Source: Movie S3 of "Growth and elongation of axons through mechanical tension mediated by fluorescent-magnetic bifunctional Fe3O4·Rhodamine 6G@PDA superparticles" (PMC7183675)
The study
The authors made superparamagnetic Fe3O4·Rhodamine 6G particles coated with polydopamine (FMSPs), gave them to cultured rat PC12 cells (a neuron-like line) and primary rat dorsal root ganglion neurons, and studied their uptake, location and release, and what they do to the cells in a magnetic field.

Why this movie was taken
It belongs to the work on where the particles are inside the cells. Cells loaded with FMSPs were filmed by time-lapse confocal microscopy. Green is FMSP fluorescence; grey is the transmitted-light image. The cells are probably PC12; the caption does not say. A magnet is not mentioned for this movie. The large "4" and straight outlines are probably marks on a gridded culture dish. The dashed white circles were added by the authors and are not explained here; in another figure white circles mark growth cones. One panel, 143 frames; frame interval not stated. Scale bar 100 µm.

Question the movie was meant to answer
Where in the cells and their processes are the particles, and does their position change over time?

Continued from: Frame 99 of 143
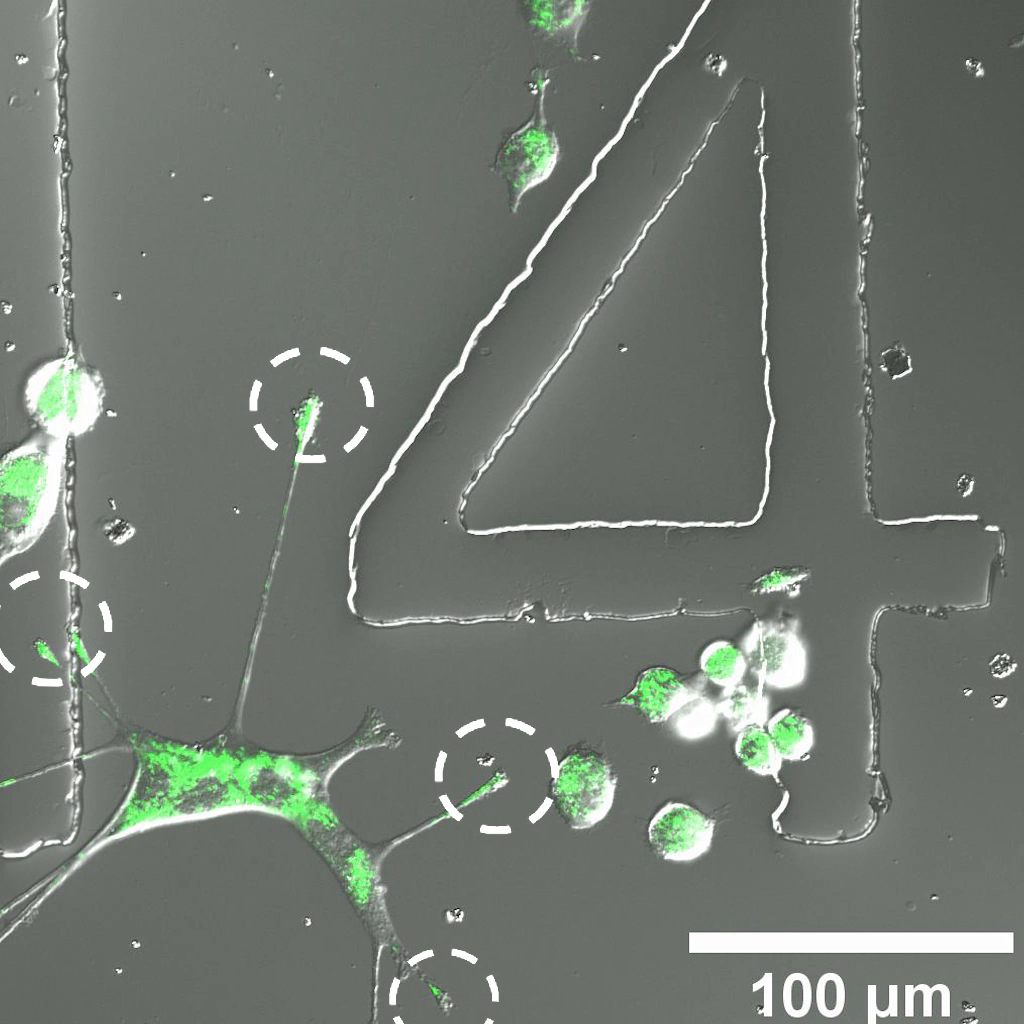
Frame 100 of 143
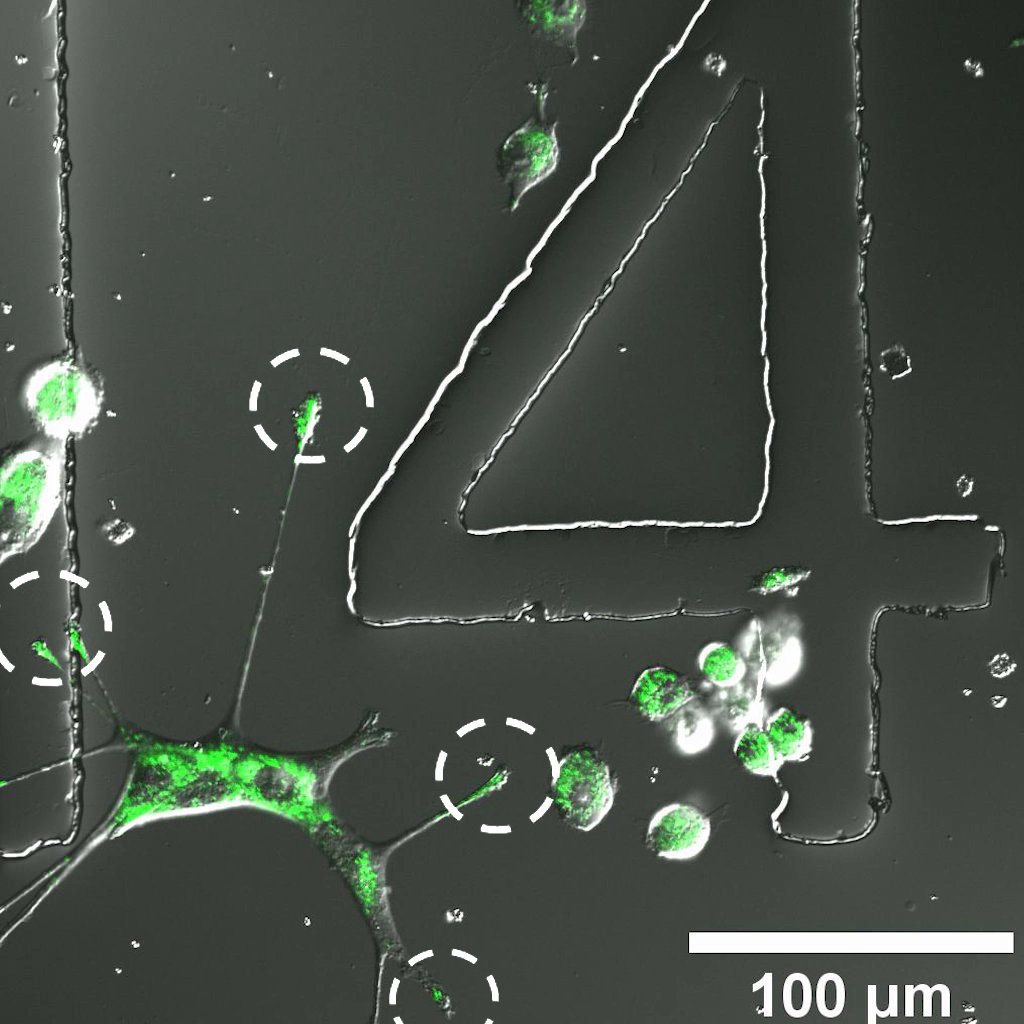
The loaded cell in the rounded group withdraws the short process it had just extended and takes the FMSPs back with it. The broad, particle-filled base, roughly 7 µm long, is gone, and the cell is rounder, with only a thin strand left that looks like a filopodium or retraction fibre. Protrusion failing to hold its adhesion, followed by actomyosin retraction, would explain this. The particles return with the bulk cytoplasm, so retrograde vesicle transport is not needed.

The clump and its circled growth cones barely move, and those tips stay loaded. A small swelling appears midway along the upper neurite; it could be a bulge of packed cargo, but debris touching the shaft would look the same. The sharper granules and clearer nuclei in several cells coincide with an abrupt darkening of the transmitted image, so refocusing or changed settings probably explains them better than particle redistribution.

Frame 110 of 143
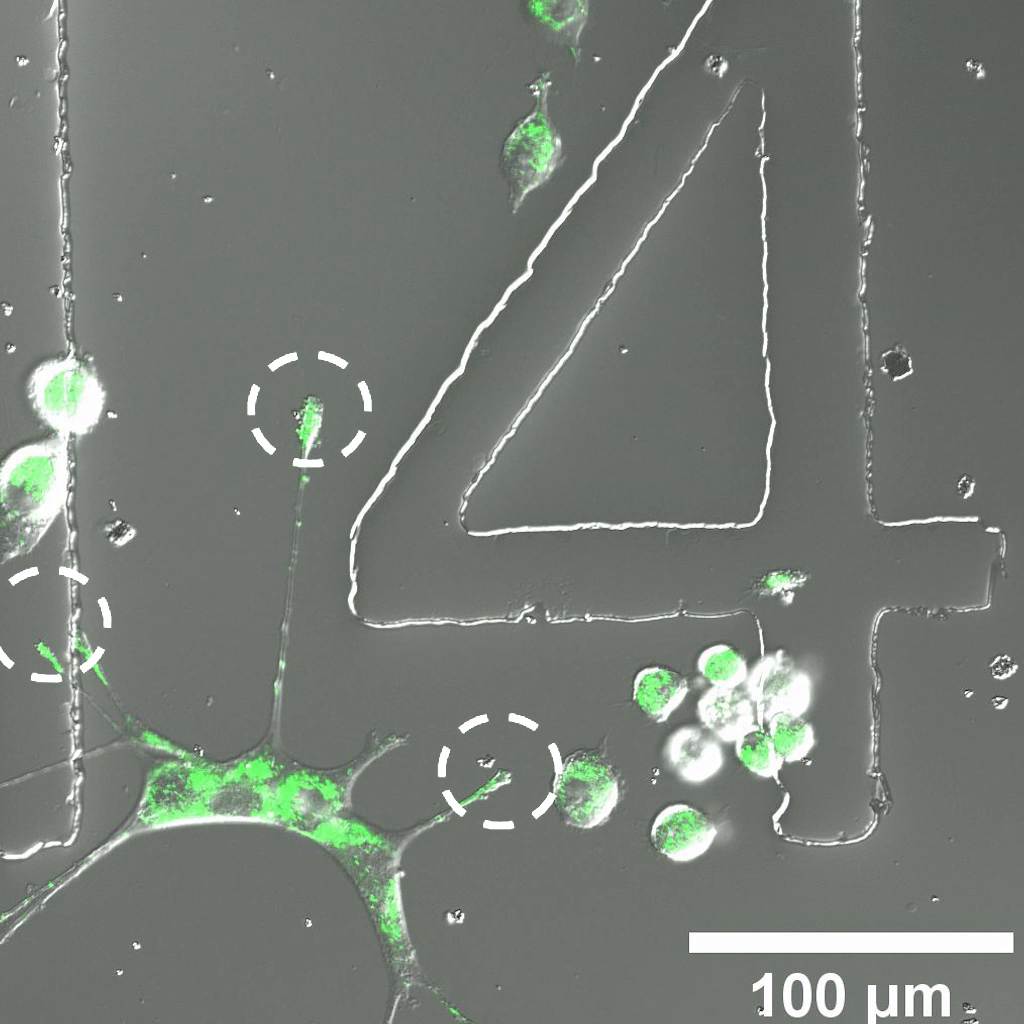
The clump migrates on toward its right side, about 10 µm, with the upper and right growth cones holding and staying loaded. The right shaft shortens, while the inner upper-left neurite pays out behind the moving cell bodies. FMSPs fill that neurite's base, and its terminal cluster smears back along the shaft. Cytoplasm left behind under tension would explain both, though vesicles entering or returning along the shaft could contribute. The end cluster is therefore not a fixed store.

The upper neurite carries FMSPs toward the cell body. A spot moves inward step by step, more than 20 µm between frames 101 and 109, followed by others, and a swelling in the shaft takes a similar path over about 30 µm. The neurite's base recedes only about 4 µm and an FMSP spot nearer the tip stays in place, so the whole shaft is not being dragged; dynein-driven transport, or swellings of packed cargo travelling along the shaft, is likely, and loose debris unlikely. Just behind the growth cone another spot creeps a few micrometres outward.

The stump's splayed ending narrows and gains a few FMSP spots. The lower tip leaves the field, probably still advancing, so its load can no longer be followed.

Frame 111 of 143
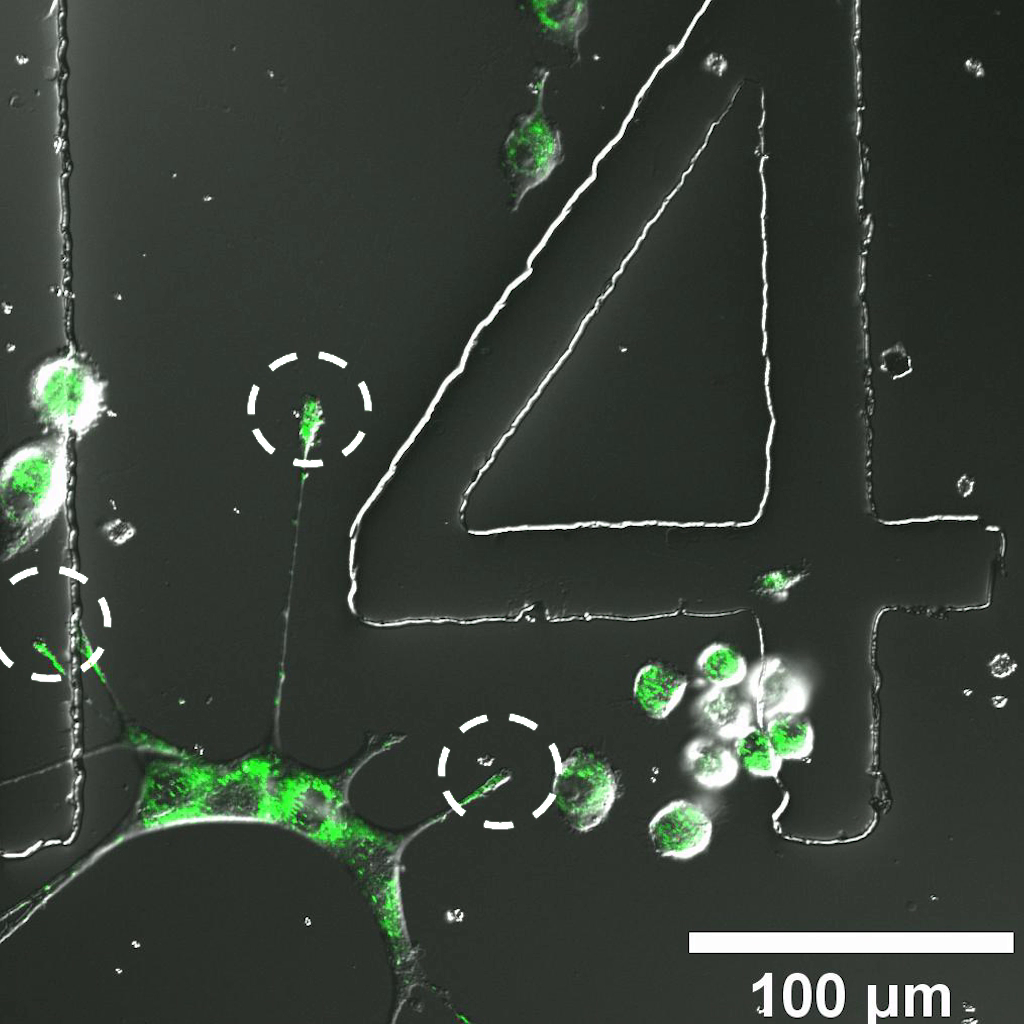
The clump and its held growth cones barely move, so the cells largely keep their FMSP distribution, with the upper, right and upper-left neurite ends still loaded. At the base of the upper neurite, the FMSP spots lie about 3–4 µm nearer the cell body while the base itself stays put. That continues the inward trend and fits dynein-driven transport.

In the rounded group, a loosely attached cell shifts about 5 µm toward its neighbours, and the loaded cell below it loses a short point and becomes rounder, probably by actomyosin retraction. Above the group, the FMSP-loaded tip stranded when the long neurite collapsed extends a thin projection, so it still seems able to push out membrane without a cell body.

Sharper granules and clearer nuclei again accompany an abrupt darkening of the transmitted image, as at frame 100, so they are not evidence that particles redistributed.

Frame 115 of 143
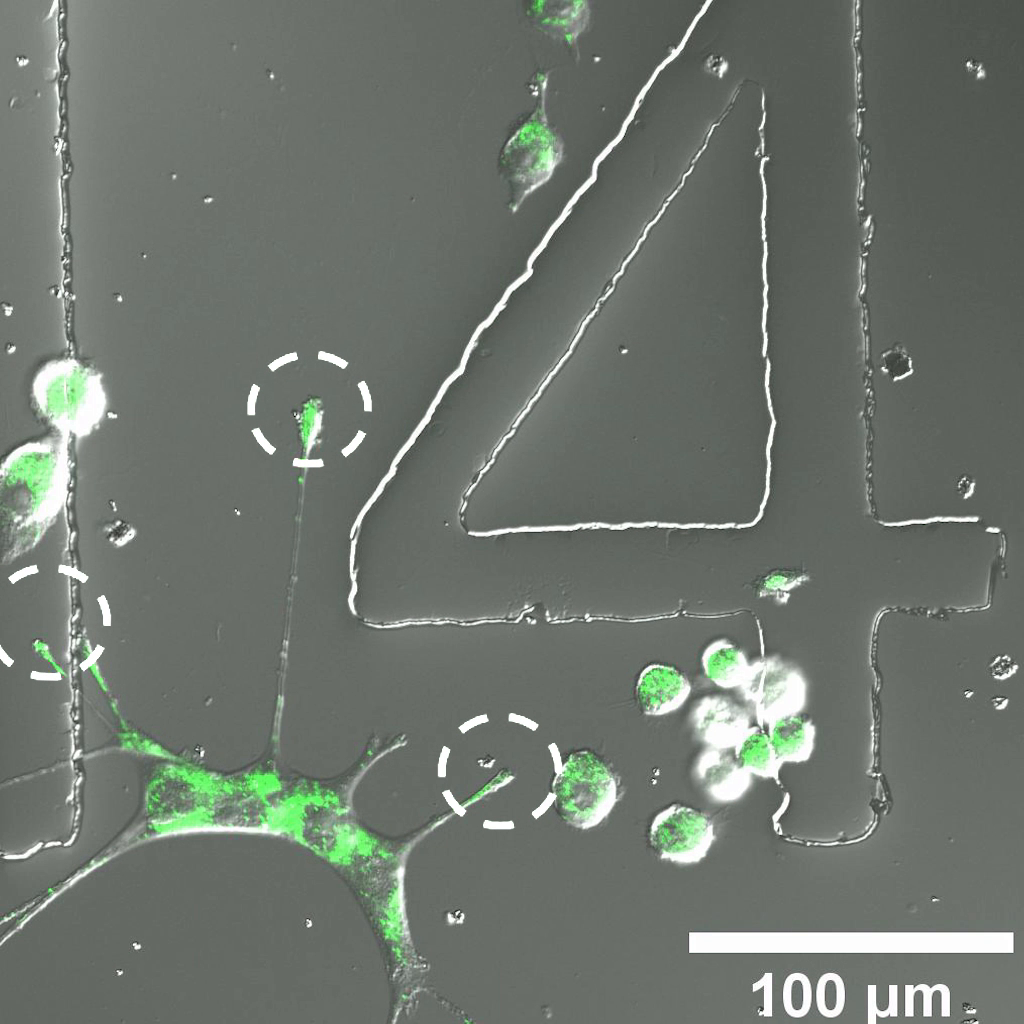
The clump's cell bodies sag about 3–5 µm toward their smooth free edge while the circled growth cones hold, so the upper neurite is again being paid out slightly. Actomyosin contraction or a small shift in adhesion could produce this brief reversal. Near the upper neurite's base, the upper of two FMSP spots closes on the lower one by frame 112, moving about 7 µm while the base sinks less than 2 µm, so the shaft cannot simply be dragging both; dynein is the likely motor. After that the joined spots move no more than the sagging base, which drag would explain. The spot just behind the growth cone stays nearly still.

The end cluster of the inner upper-left neurite slides about 5 µm back toward the clump, stretching along the shaft, so its store is starting to return. More spots lie in the splayed stump, which fits delivery, though the transmitted background brightens steadily, so refocusing could contribute.

In the rounded group, the loosely attached cell edges a few micrometres closer to its neighbours. The stranded tip of the long neurite repeatedly changes its projections without travelling far, suggesting active protrusion with weak net adhesion.

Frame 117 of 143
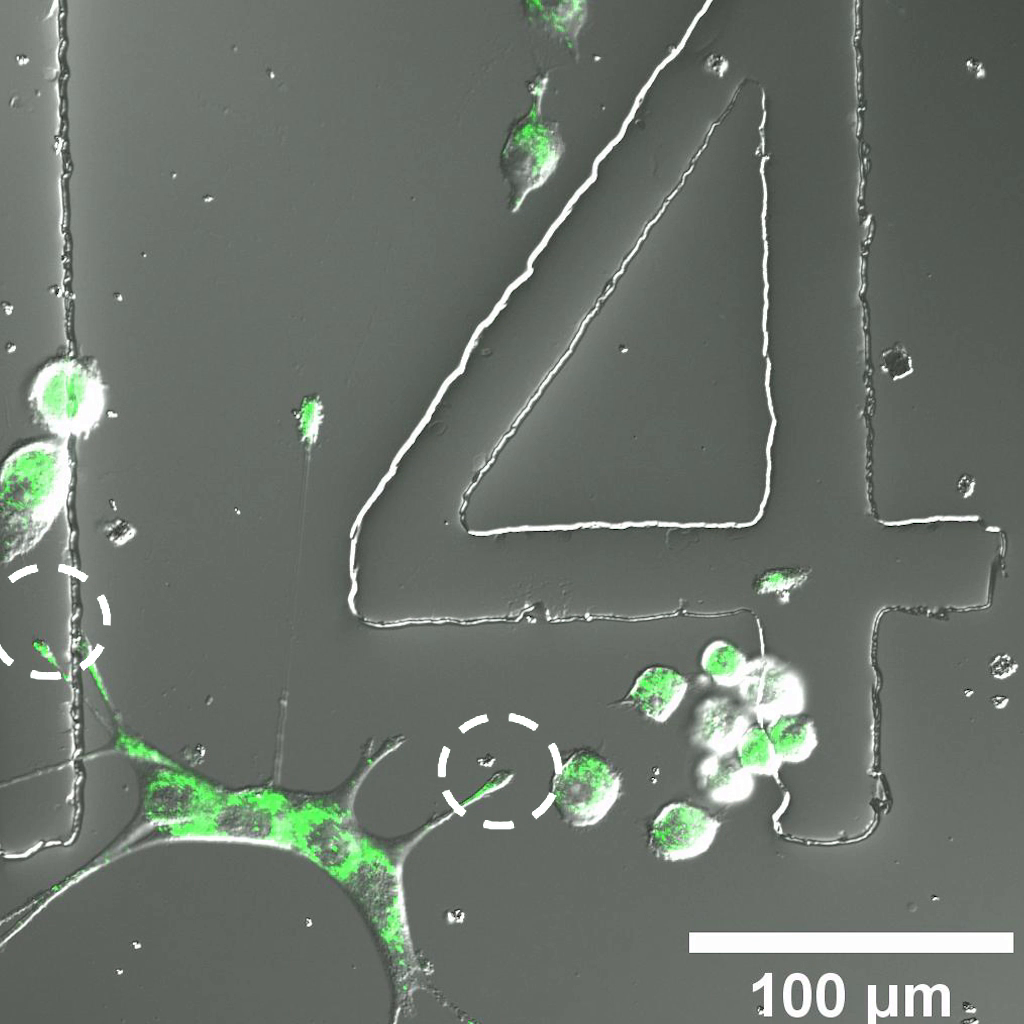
The upper neurite is failing: its shaft collapses to a barely visible thread about 75 µm long, still running from the growth cone to a thicker basal stub of roughly 28 µm. The shaft first narrows at frame 116, then abruptly steps down in calibre by frame 117. Tension from the receding cell bodies has probably pulled microtubule-containing cytoplasm apart, leaving a membrane tether, as in the long neurite; axial retraction of cytoplasm within an intact membrane would look similar. The clump's tented edge flattens at the neurite's base, which sinks about 6 µm, as expected if that pull weakens.

The distal FMSPs stay in the compact tip and are probably becoming stranded. The spots near the base leave the shaft by frame 116, as its swellings slide toward the cell body, so they most likely return with retracting cytoplasm, though dynein could contribute. A modest background darkening at frame 117 cannot explain thinning that began beforehand. The authors' circle on the tip disappears with the shaft, just as it did when the long neurite collapsed, so the circles probably mark only growth cones on connected neurites.

A loaded cell beside the rounded group extends a short point.

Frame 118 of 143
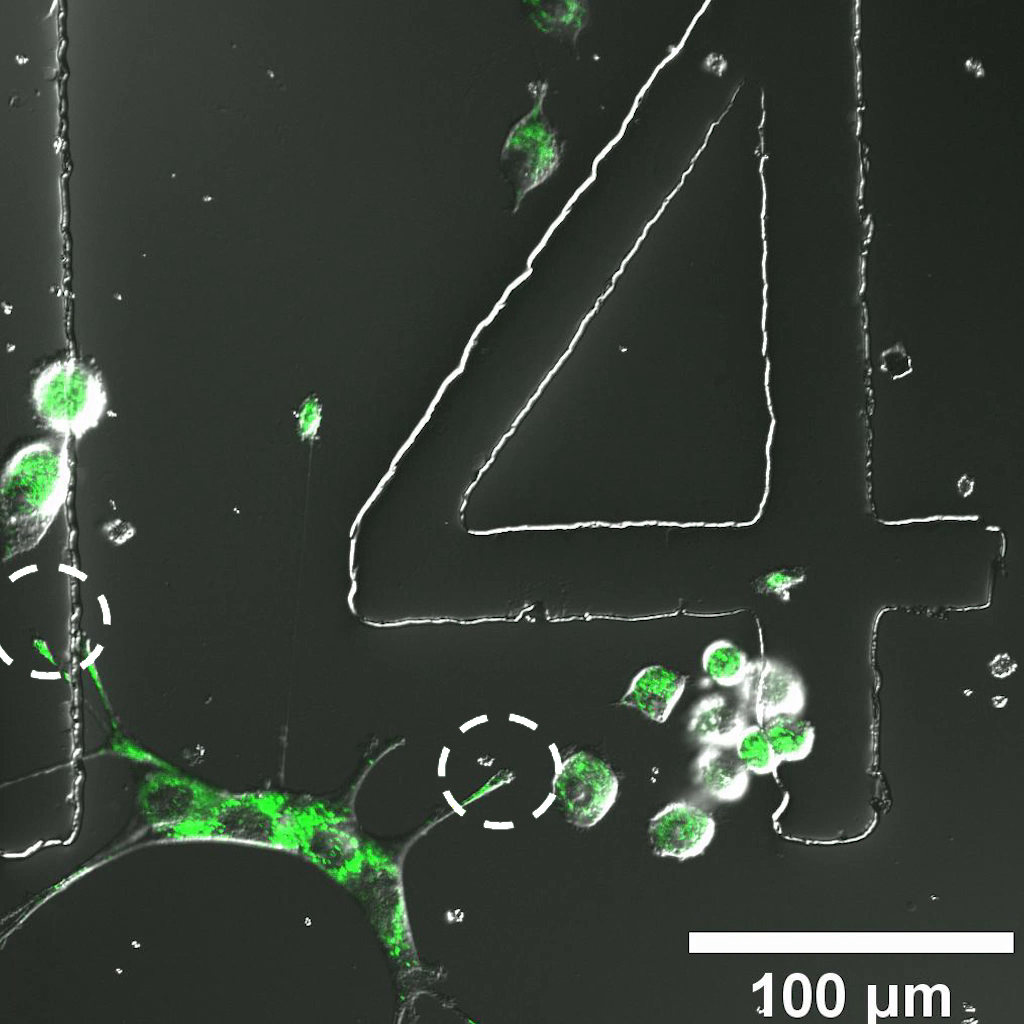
The upper neurite keeps emptying toward the cell body: its thicker basal stub shortens from about 28 to 17 µm and narrows, while a fine thread still reaches the growth cone. The inward movement of this step in calibre fits cytoplasm, and probably its cytoskeleton, drawing back inside a membrane that remains continuous as a tether. The darker background may make the thread look fainter, but would not readily move the step. The distal tip barely moves and stays loaded, while neither stub nor thread shows clear FMSP signal, so those particles are probably cut off from ordinary vesicle traffic before the membrane breaks.

The right and upper-left neurite ends also keep their FMSPs. Beside the rounded group, the lowest loaded cell loses a short point and its neighbour's corner sharpens, as expected for brief protrusion and retraction. Sharper granules and clearer nuclei again coincide with the abrupt darkening, so they are not evidence of particle redistribution.

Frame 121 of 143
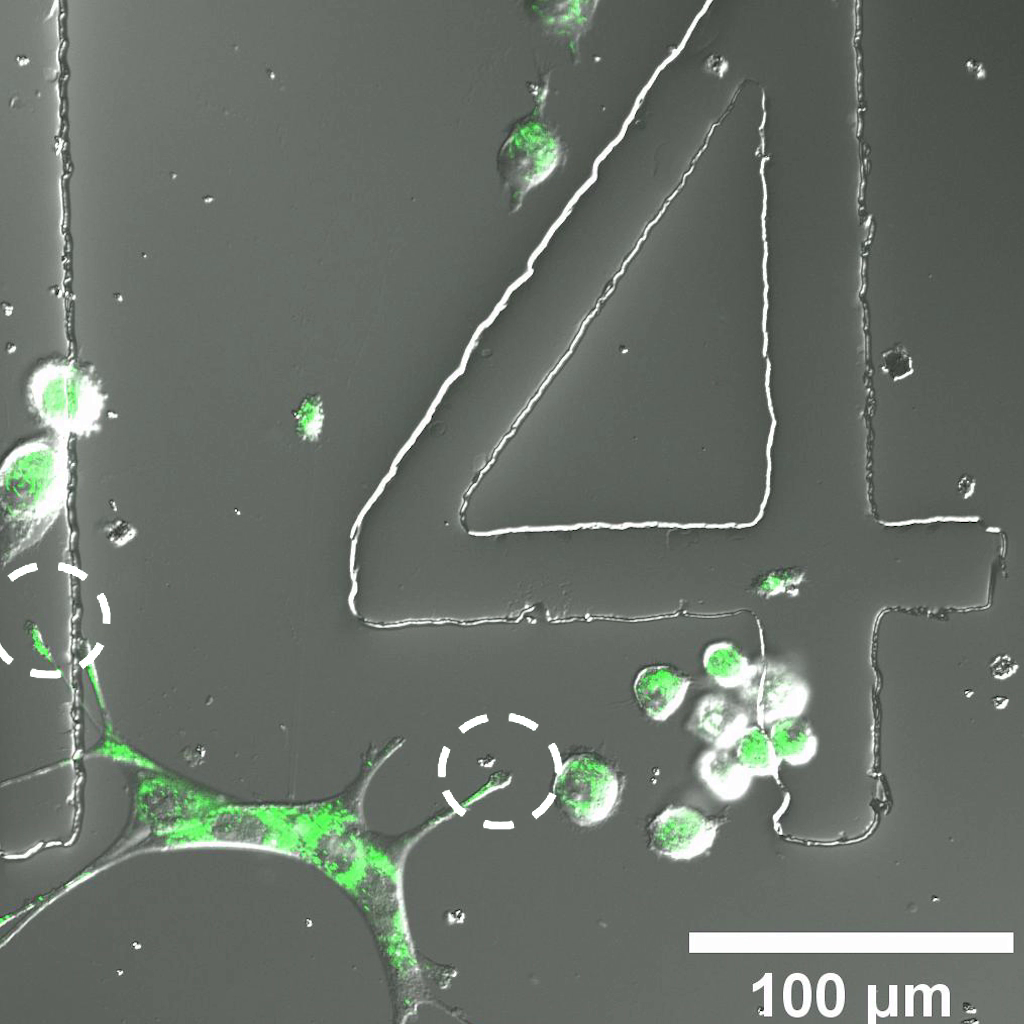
The upper neurite's last link to its growth cone is fading. The thread is clear in frames 119 and 120, and by frame 121 its contrast falls to about a third, yet a very fine line can still be traced along most of the way to the tip. The cytoplasm has drawn back and the membrane tether seems close to failing, though the brightening background accounts for some of the loss. The clump's edge beneath it sags about 3 µm more, consistent with a weakening pull. The tip stays put, still loaded, shorter and rounder than at frame 117 and with a ragged outline, so its FMSPs look stranded even before a break is visible.

FMSP spots become visible along the thick lower-left process; delivery from the cell bodies could explain this, but refocusing could too. The inner upper-left neurite's end cluster lengthens slightly toward the clump and dims, which fits cargo slipping back rather than arriving.

Beside the rounded group, the pointed loaded cell withdraws its point by frame 120 and rounds up, probably by actomyosin contraction; its particles stay inside.

